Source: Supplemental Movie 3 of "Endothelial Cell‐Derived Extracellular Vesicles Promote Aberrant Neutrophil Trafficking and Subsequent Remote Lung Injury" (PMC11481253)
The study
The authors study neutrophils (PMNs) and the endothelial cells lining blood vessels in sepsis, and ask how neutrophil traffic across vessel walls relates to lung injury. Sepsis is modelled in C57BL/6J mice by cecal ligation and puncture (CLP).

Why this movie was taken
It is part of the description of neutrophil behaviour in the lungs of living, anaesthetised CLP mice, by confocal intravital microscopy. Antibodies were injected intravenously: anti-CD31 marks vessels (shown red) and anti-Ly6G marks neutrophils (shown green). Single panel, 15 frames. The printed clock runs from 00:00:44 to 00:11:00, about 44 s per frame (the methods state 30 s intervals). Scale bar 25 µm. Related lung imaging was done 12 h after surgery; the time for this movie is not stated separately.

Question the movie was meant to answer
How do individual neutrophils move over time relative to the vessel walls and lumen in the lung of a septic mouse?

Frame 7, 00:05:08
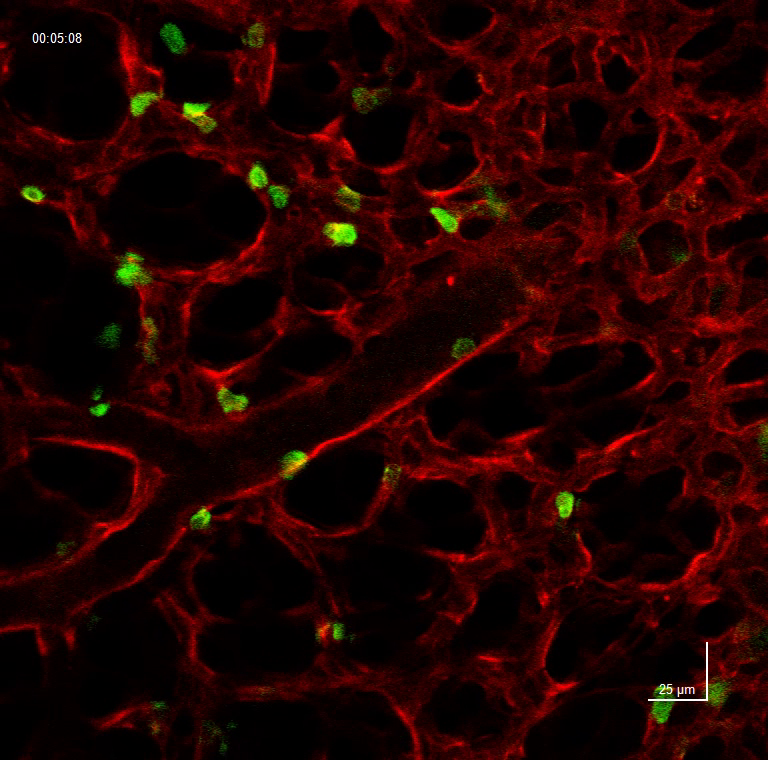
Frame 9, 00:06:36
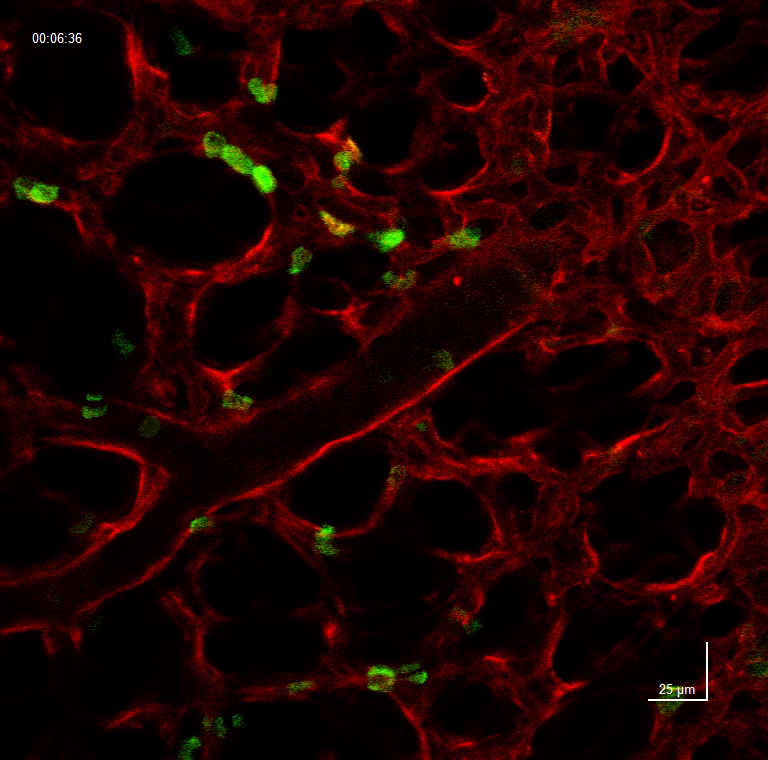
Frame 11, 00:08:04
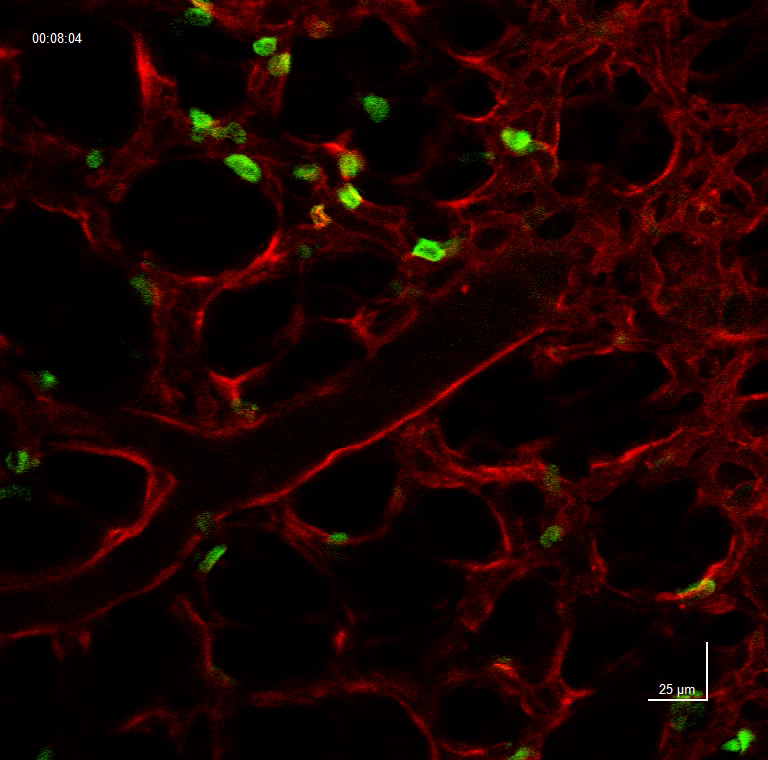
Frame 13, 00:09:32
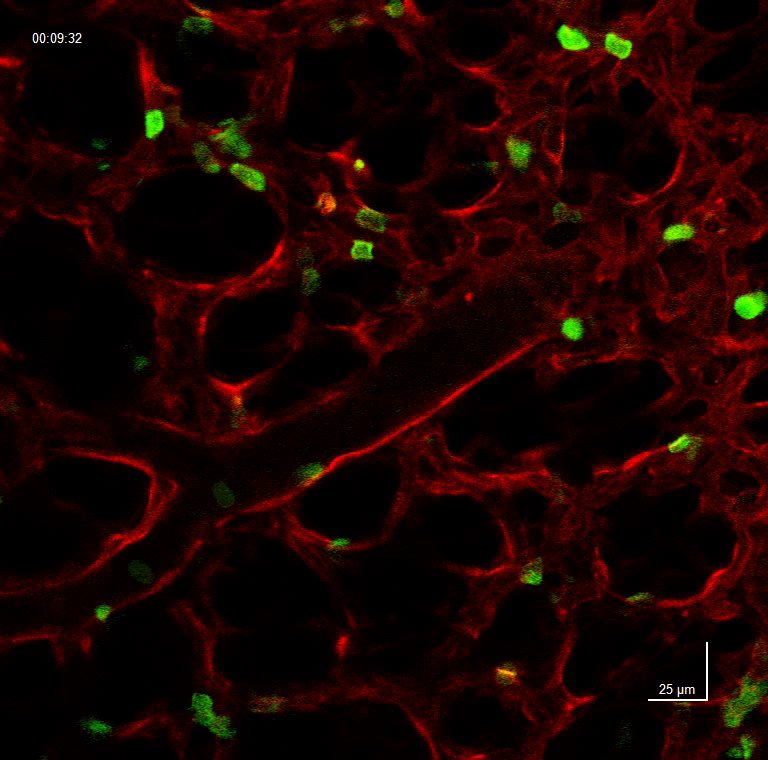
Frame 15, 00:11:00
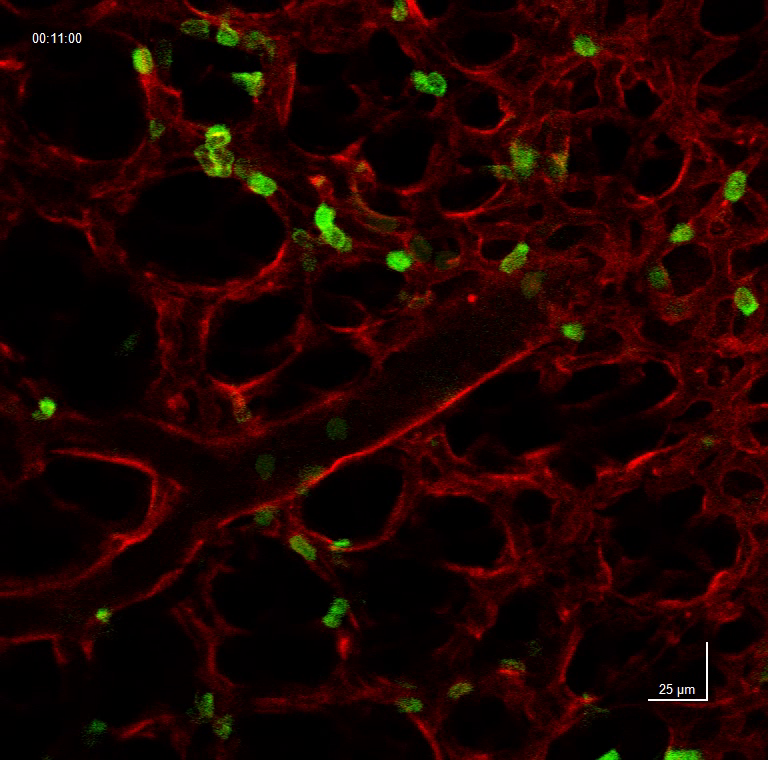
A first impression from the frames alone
A slowly moving cell body shifts from Ly6G-dominant to CD31-dominant signal. Seen: at 00:05:08 a bright Ly6G body with some CD31 overlap lies in this mesh. At 00:05:52 a strongly double-labelled body is at nearly the same place. From 00:06:36 to 00:11:00 a compact body becomes progressively more CD31-dominant and smaller. Relative to the fixed CD31 spot in the large vessel, it shifts at most about 8 µm per frame in a mostly steady direction, roughly 30 µm from 00:05:52 to the end. That is close to the wall crawler's pace, and the small steps make one identity plausible. The notes did not follow it. Inference: a neutrophil may be becoming wrapped by endothelial membrane, or losing or internalising Ly6G or its antibody. It could also carry acquired endothelial or platelet CD31, or be a CD31-rich monocyte or platelet aggregate that only briefly overlapped a neutrophil. Defocus alone would not easily raise the CD31 share, but bleaching of the Ly6G dye or a bright junction behind the cell could.

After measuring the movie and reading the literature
CD31-rich moving body loses neutrophil stain, cause unresolved
In a septic mouse lung, one slow-moving body rich in the vessel marker CD31 turns from green to red over about five minutes because its neutrophil stain drops while its vessel marker stays steady; some other lingering cells fade as fast and some do not, so the cause is not settled.

The first reader's track is real. One compact body with both labels moves 24 um net over seven frames (8-14) in the capillary mesh beside the largest alveolus, stop-and-go, about 6 um/min. Its red travels with it; the places it visits are dim in CD31 before it comes and after it leaves. It is the only transient double-labelled CD31-bright object in frames 10-14. Frame 7 and frame 15 are weaker links.

Its green-to-red ratio falls about fourfold. Net CD31 stays at 107-133, while Ly6G falls from 148 to 37. So the body is CD31-rich from the start and loses green; it does not gradually gain CD31. That makes progressive endothelial wrapping unlikely. It also does not shrink steadily in red.

Why the green falls is not settled. No laser-off control, z-stack or cell-type marker exists. Anti-Ly6G carried PE, and fading in cells that stay under the laser is the simplest candidate. Strictly linked residents support it: 7 of 8 in this movie lose green relative to red. A looser set gives 9 of 13 here, 54 of 69 in the CLP Movie 2 and 20 of 26 in the sham movie; three residents here fall faster than the body. But the same test counts against uniform fading. The typical resident loses about half as fast as the body, the three residents followed in its late period keep their green, and cells do not steadily redden with time in view in Movies 2 and 3. Neighbouring neutrophils touching the body in frames 8 and 10 may have raised its early green, and the green nearly levels off after frame 12 in one mask. Cell-specific Ly6G loss remains possible, at about 15-20%, from one cell.

A second CD31-rich moving body occurs in CLP Movie 2, also reddening. None was clear in the sham movie, which has few cells. Two antibodies cannot name the cell. The nearest paper opened warns that a CD31 antibody used for vessels also labels neutrophils and platelets; uptake of endothelial membrane by neutrophils is published. CD31 on a blood cell is therefore ordinary.

The source paper's Figure 2D is this very stretch and shows the body without an arrow, with the arrow on another cell; the text read does not mention it. What is left as new is only the fall in Ly6G at constant CD31, in one body, with an unresolved cause. A genetic neutrophil reporter, or a non-bleaching Ly6G dye, would decide it.

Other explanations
A) Early green inflated by neutrophils touching or lying above the body, about 30%. For: a strand to a neighbour in frame 8, contact in frame 10, frame 7 half green; the green levels off after frame 12. Against: the fall includes frames 9 and 11, where it is laterally separate; red-only masks keep falling to frame 14.
b) Cell-specific Ly6G shedding, internalisation or digestion, about 20%. For: late residents keep their green while the body loses it. Against: three residents lose it faster; one cell only.
c) Wrapping by endothelium or gain of CD31, about 5%. Against: net CD31 flat from frame 8; red and green correlate on the body, r 0.77-0.90. Slight rise in raw red is the only support.
d) Focus drift exposing a junction, chain of unrelated objects, or channel spill: each under 5% for frames 8-14. Focus change does affect residents, e.g. the wall crawler loses both channels.
e) Body identity (CD31-high monocyte, platelet-neutrophil aggregate, neutrophil with endothelial membrane or vesicles, autofluorescent cell): none excluded.

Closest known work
Nearest, PMC5742122 (opened): review stating that anti-CD31 clone 390, used for endothelium, also labels neutrophils and platelets; lists lung patrolling monocytes at 10.2 um/min. Same: CD31 on blood cells in intravital imaging, similar crawling. Left as new: only a fall of Ly6G at constant CD31 in one body.
PMC11481253 (opened): source; body unmarked in Fig 2D.
PMC9358840 (opened): neutrophils take up endothelial membrane with JAM-C and VE-cadherin during transmigration. Differs: in vitro and lavage, no CD31 imaging, no Ly6G loss in the passages read.
PMC10431918 (opened): CD31 at the uropod of migrating neutrophils. Differs: no Ly6G loss in the passages read.
PMC9738100 (search listing only, not opened): platelet-neutrophil complexes in lung inflammation.

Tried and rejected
Fixed CD31 structure, unrelated objects, channel spill, rising net CD31. My first reading, that fading fully explains the shift, was itself weakened: a looser resident track set and a time-in-view test did not support uniform bleaching. These tests have limits: tracks are short, survivors are selected, and one late resident (347,159) is at the 'tip' where several objects overlap. Whole-field median green is not a bleaching control because cells turn over. Scale-bar hits were dropped.

